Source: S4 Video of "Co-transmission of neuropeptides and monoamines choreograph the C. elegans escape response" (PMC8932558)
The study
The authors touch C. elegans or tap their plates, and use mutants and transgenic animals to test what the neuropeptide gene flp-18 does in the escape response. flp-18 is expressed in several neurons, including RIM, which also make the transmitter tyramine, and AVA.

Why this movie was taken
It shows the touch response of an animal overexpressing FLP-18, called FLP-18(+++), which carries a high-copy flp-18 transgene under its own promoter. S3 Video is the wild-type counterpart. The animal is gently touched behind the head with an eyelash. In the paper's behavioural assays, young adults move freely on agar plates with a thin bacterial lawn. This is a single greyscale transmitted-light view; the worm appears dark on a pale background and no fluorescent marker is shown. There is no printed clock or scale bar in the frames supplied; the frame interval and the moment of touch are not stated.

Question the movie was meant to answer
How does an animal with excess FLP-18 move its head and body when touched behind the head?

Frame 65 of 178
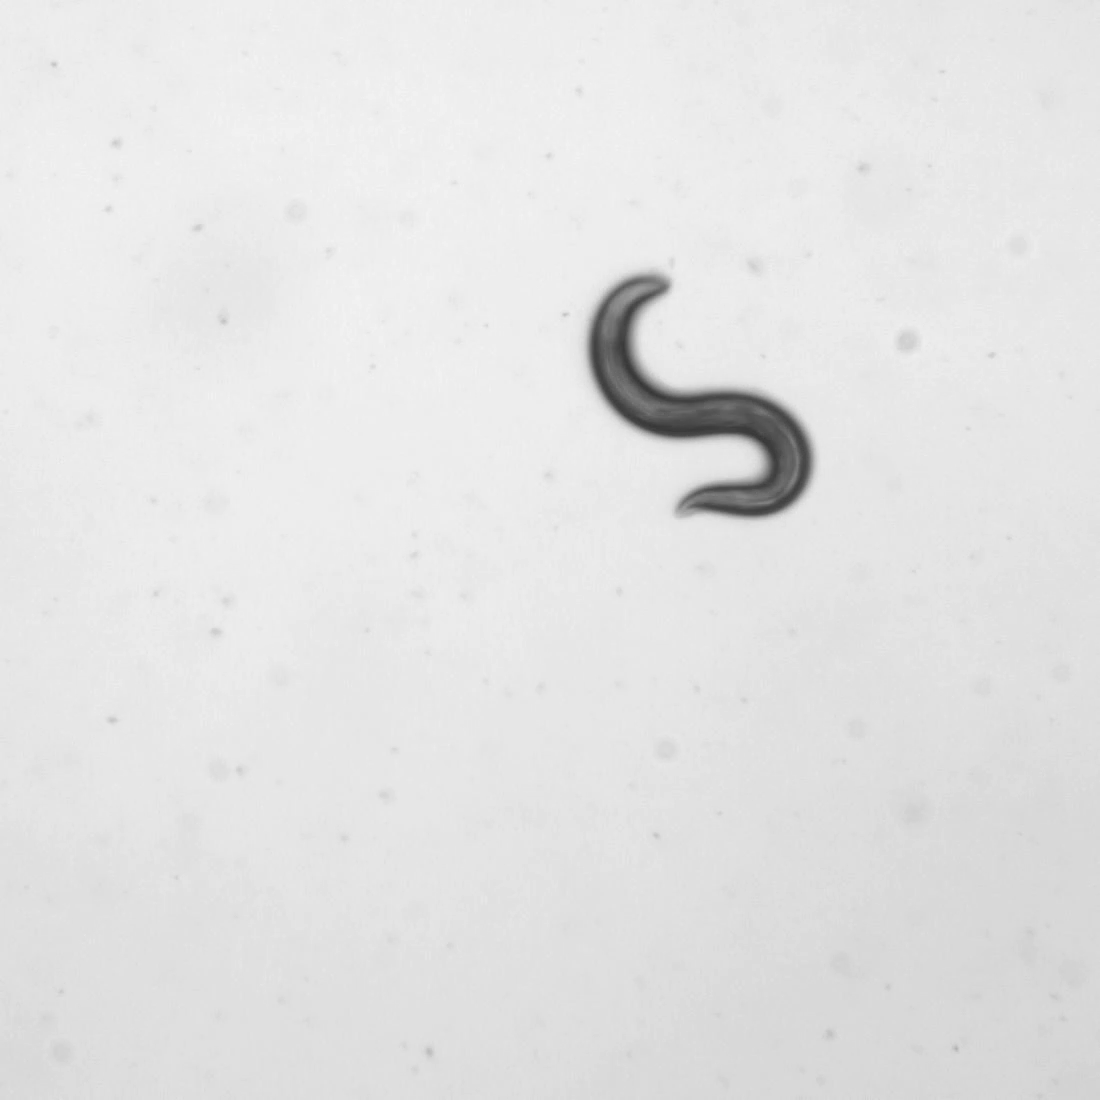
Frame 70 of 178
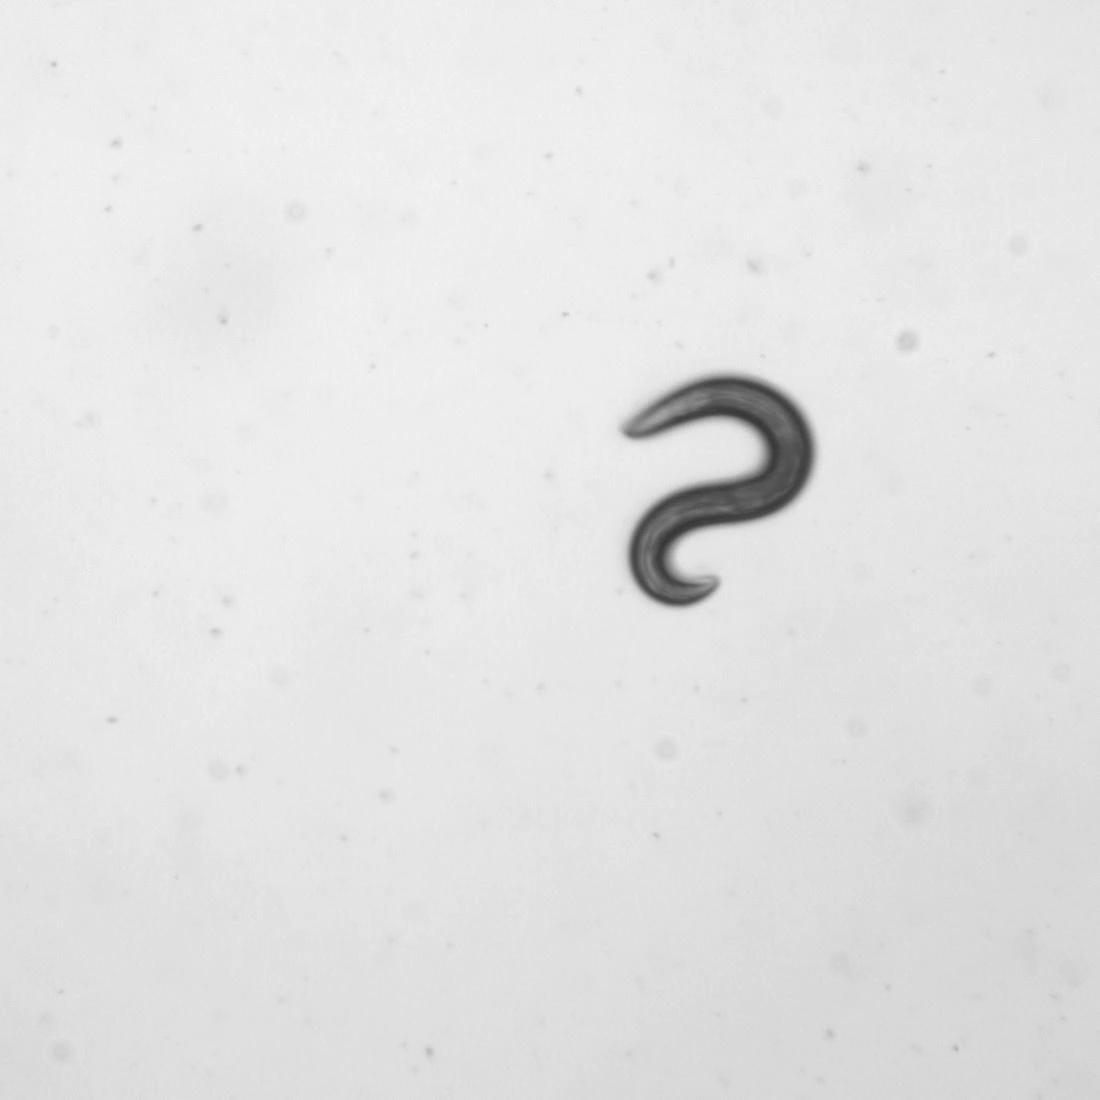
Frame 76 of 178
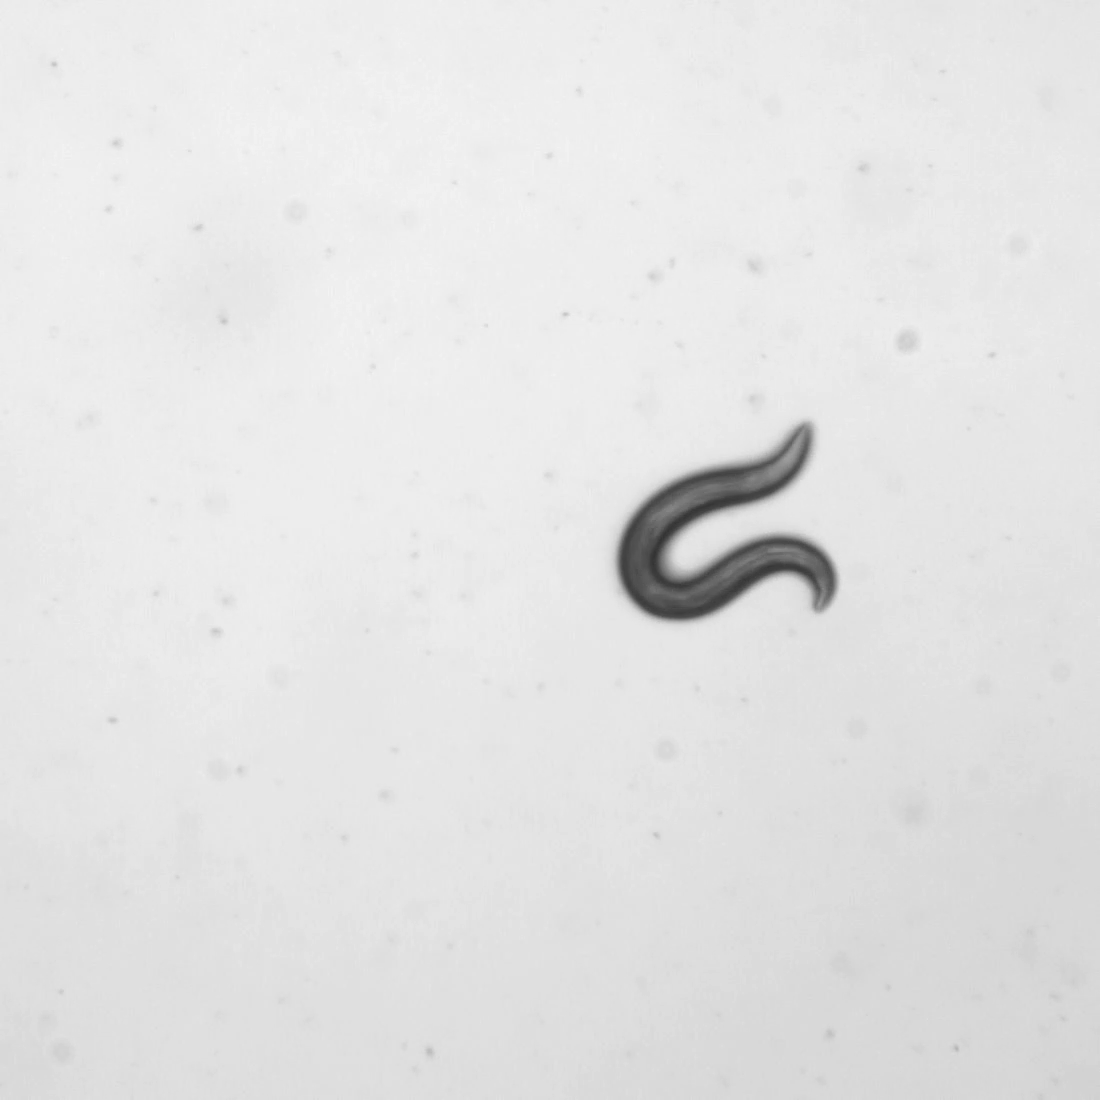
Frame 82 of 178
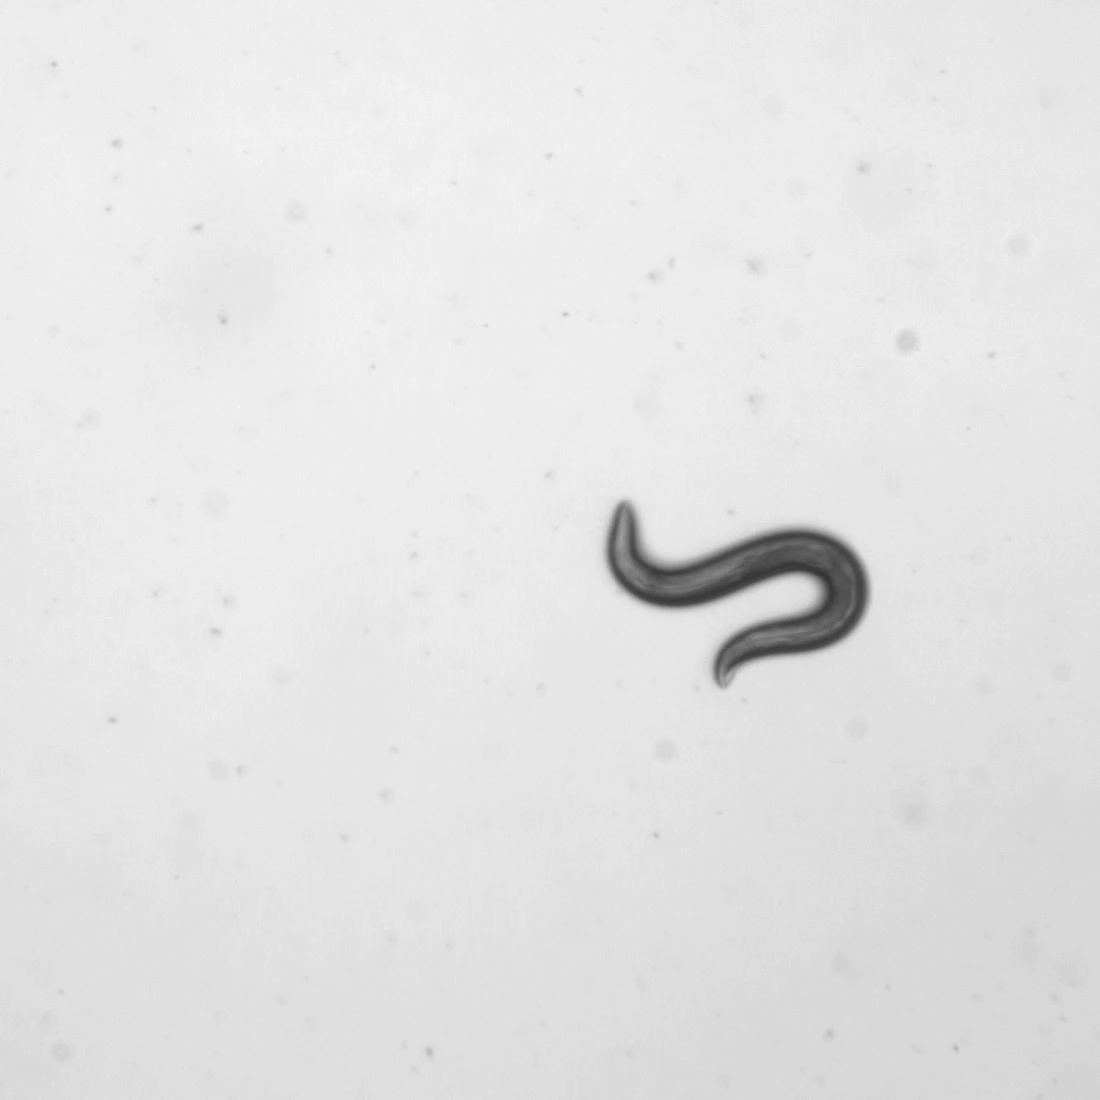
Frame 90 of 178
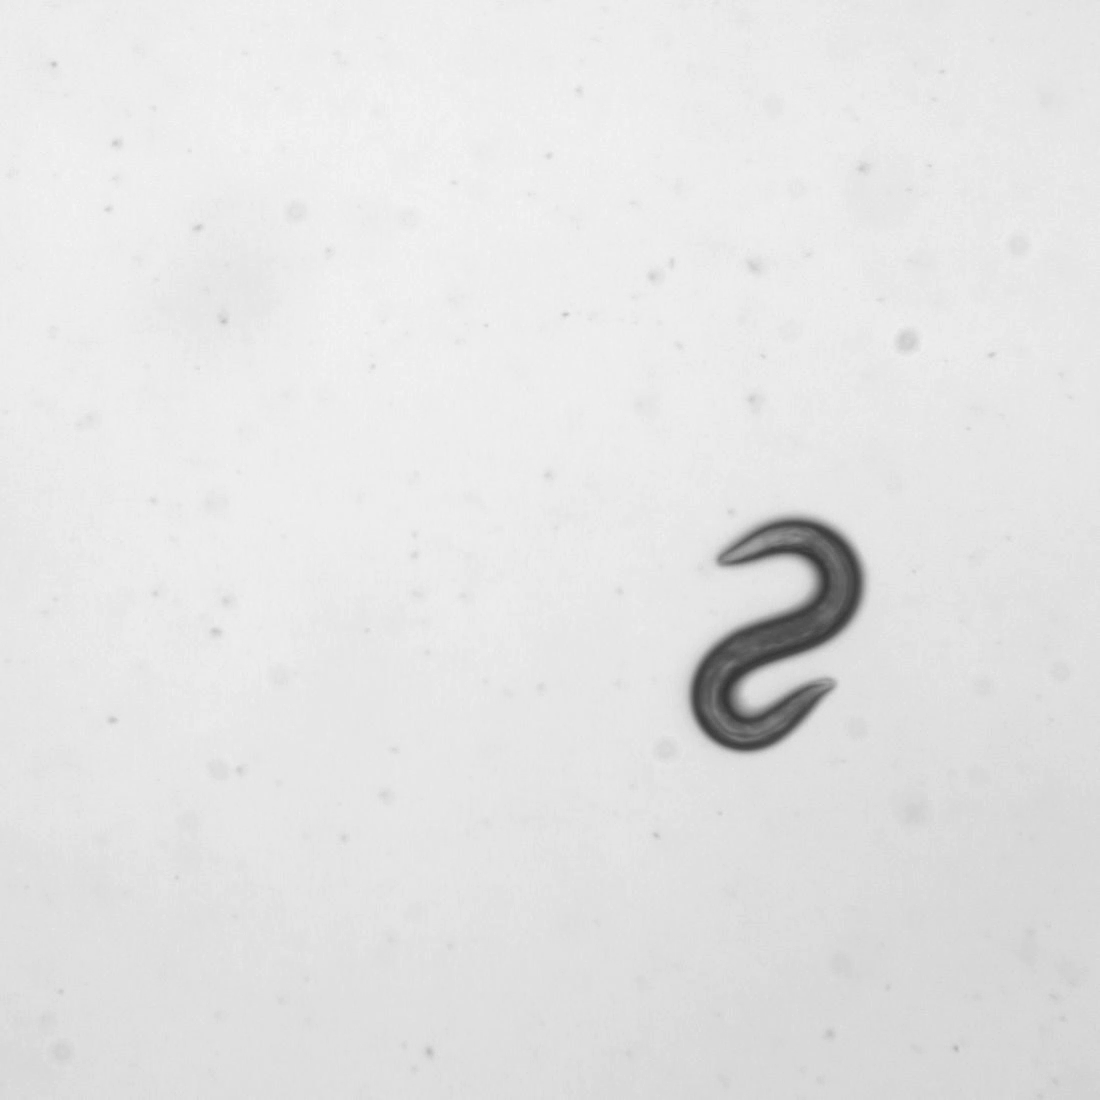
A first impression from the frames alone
Bends are exaggerated in backing but not in forward crawling. Seen in the frames: backing folds the body into U-shaped bends of about 180-200 degrees, on both sides in turn (68, 72, 76, 80, 90, 98). The same animal crawls forward with ordinary shallow S-bends before touch (41-56) and after the turn (150-178). The notes give about 130-145 degrees for wild-type backing and similar forward bends. Inference: the transgene is always present, so a phase-limited effect suggests that peptide release or receptor action depends on state, for example release when AVA and RIM are active. Stronger A-type motor drive after touch is an alternative.

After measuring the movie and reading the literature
Peptide-rich worm folds deepest while backing up
After a touch, one worm carrying extra FLP-18 peptide backed away in nearly hairpin bends (about 190 degrees each) although it crawled forward with near-normal bends at the same speed; only 2 of the 6 peptide-rich worms that could be tracked showed this clearly, and the paper's own averages show extra bending before as well as after stimulation.

What could not be tested comes first. There are no npr-5, dose or cell-specific movies and no release signal during an escape, so the cause is untested. The one generality test available went against a broad claim: of six overexpressors tracked in three movies, two bend clearly more in backing than in forward crawling at matched speed, and four do not.

In S4 itself the observation is solid. After touch the animal backs through nearly hairpin bends, 192 degrees at the median and equal on both sides, and crawls forward with bends of 102 degrees before touch and 111 after the turn. At matched speed the values are 192 and 111, and curvature is 1.5 times higher in backing. Its forward bends before touch are still somewhat deeper than wild type's, so forward crawling is not wholly spared.

The wild-type animal also makes larger bends in reverse, 142 against 96 degrees at matched speed, but with almost the same curvature, because its waves are longer. The touched comparison is one reversal per genotype.

An S1 animal repeats the effect without an eyelash, after contact with another worm: 149 against 89 degrees. The S2 upper-left animal bends deeply both ways, and the S1 middle animal has less curvature in backing. Most of the unclear animals reverse slowly or briefly, so a requirement for vigorous reversal is possible but not shown.

The paper's population data explain much. Overexpressor curvature is raised before and after tap by about the same factor (Fig 5C-D), which suggests a standing rise in muscle excitability; muscle calcium rises and needs npr-5 (Fig 7). This is my preferred account, though it does not predict S4's ordinary forward bends after the turn. The paper also supports a stimulus-linked part: npr-5 loss lowers curvature only after tap (S4 Fig), and extra NPR-5 from its own promoter raises it only after tap (Fig 6F-G). Those five-second windows mix backing and turning. FLP-18::Venus loss over hours (Fig 4) cannot show gating within one escape.

The direction split is not plotted in any figure I opened. S3 Fig displays it in a projection made for head movements, the Fig 2G kymograph hints at it, Fig 3 measures other parts of the touch response, and the Fig 8 model gives FLP-18 no role in reversal bend depth. Among papers opened, PMC5965667 on reversal length is the nearest outside the source. What is new is small: a direction difference at matched speed in two of six animals. Splitting the authors' existing tracks by direction and speed would settle it.

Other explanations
1. State-dependent peptide release or action, with little standing effect (first reader). For: S4 and S1 right-hand animals at matched speed; paper data favour a stimulus-linked part for natural peptide: npr-5 loss lowers tap-induced but not basal curvature (S4A-B Fig), and NPR-5 overexpressed from its own promoter raises tap-induced but not basal curvature (Fig 6F-G); FLP-18::Venus falls in AVA/RIM after taps (Fig 4). Against: in overexpressors basal curvature is raised; 4 of 6 animals show no clear direction effect; Fig 4 resolves hours, and coelomocyte signal shows no significant rise; 'after tap' is not 'backing'. As the main account, restricted to backing: 0.2. As one contributor after stimulation it is likely, and that is the authors' model.
2. Stronger A-type motor drive or a longer-wave backing gait, no peptide timing. For: 46% half-wave in backing; wild-type lobes are larger in backing. Against: wild-type rms hardly rises. 0.15.
3. Touch strength, plate or individual difference: uncontrolled, one touched animal per genotype. Against touch alone: S1 animal had no eyelash. 0.1.
4. Speed or tracking artefact: rejected (frames unambiguous).

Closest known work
Nearest: PMC8932558 (opened, source): same strain, deep bends basally and after tap, npr-5 dependence, stimulus-linked peptide loss. Left as new: only the split by direction at matched speed, clear in 2 of 6 animals. PMC5965667 (opened, passages): FLP-18 changes number of body bends per reversal via NPR-4 in AVA and NPR-1 in ASE; notes abnormal movement of a FLP-18::sl2::GFP line; bend depth not measured in passages read. PMC3642046 (opened, passages): flp-18 overexpression lowers acr-2(gf) convulsions; a calming effect, no directional bends in passages read. PMC12520774 (abstract only): flp-15 loss enlarges body bends. PMC6062986 (abstract only): tyramine/SER-2 in omega bends. Four searches (31-34) showed no title or abstract with FLP-18 deepening limited to backing; a limited search.

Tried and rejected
Speed as the cause (rejected in S4 and S1 right). Generality across overexpressors (failed: 4 of 6 not clear). Splice (none apparent). Head assignment across the omega turn was wrong at first and corrected; likewise S1 right. Earlier unmatched bouts against my reading: S2 upper-left backing 513-531 was 106 deg, shallower than its forward bouts (120-143), and its 181-deg reversal was about three times faster than its forward crawling; S1 left had backing bouts of only 91-103. Lobe angle alone is unreliable because wavelength and which bend is complete affect it, hence the added rms test. Not possible here: npr-5 animals, dose, cell-specific rescue, population split, calcium or release during an escape. Fig 2G read by eye, not digitised.

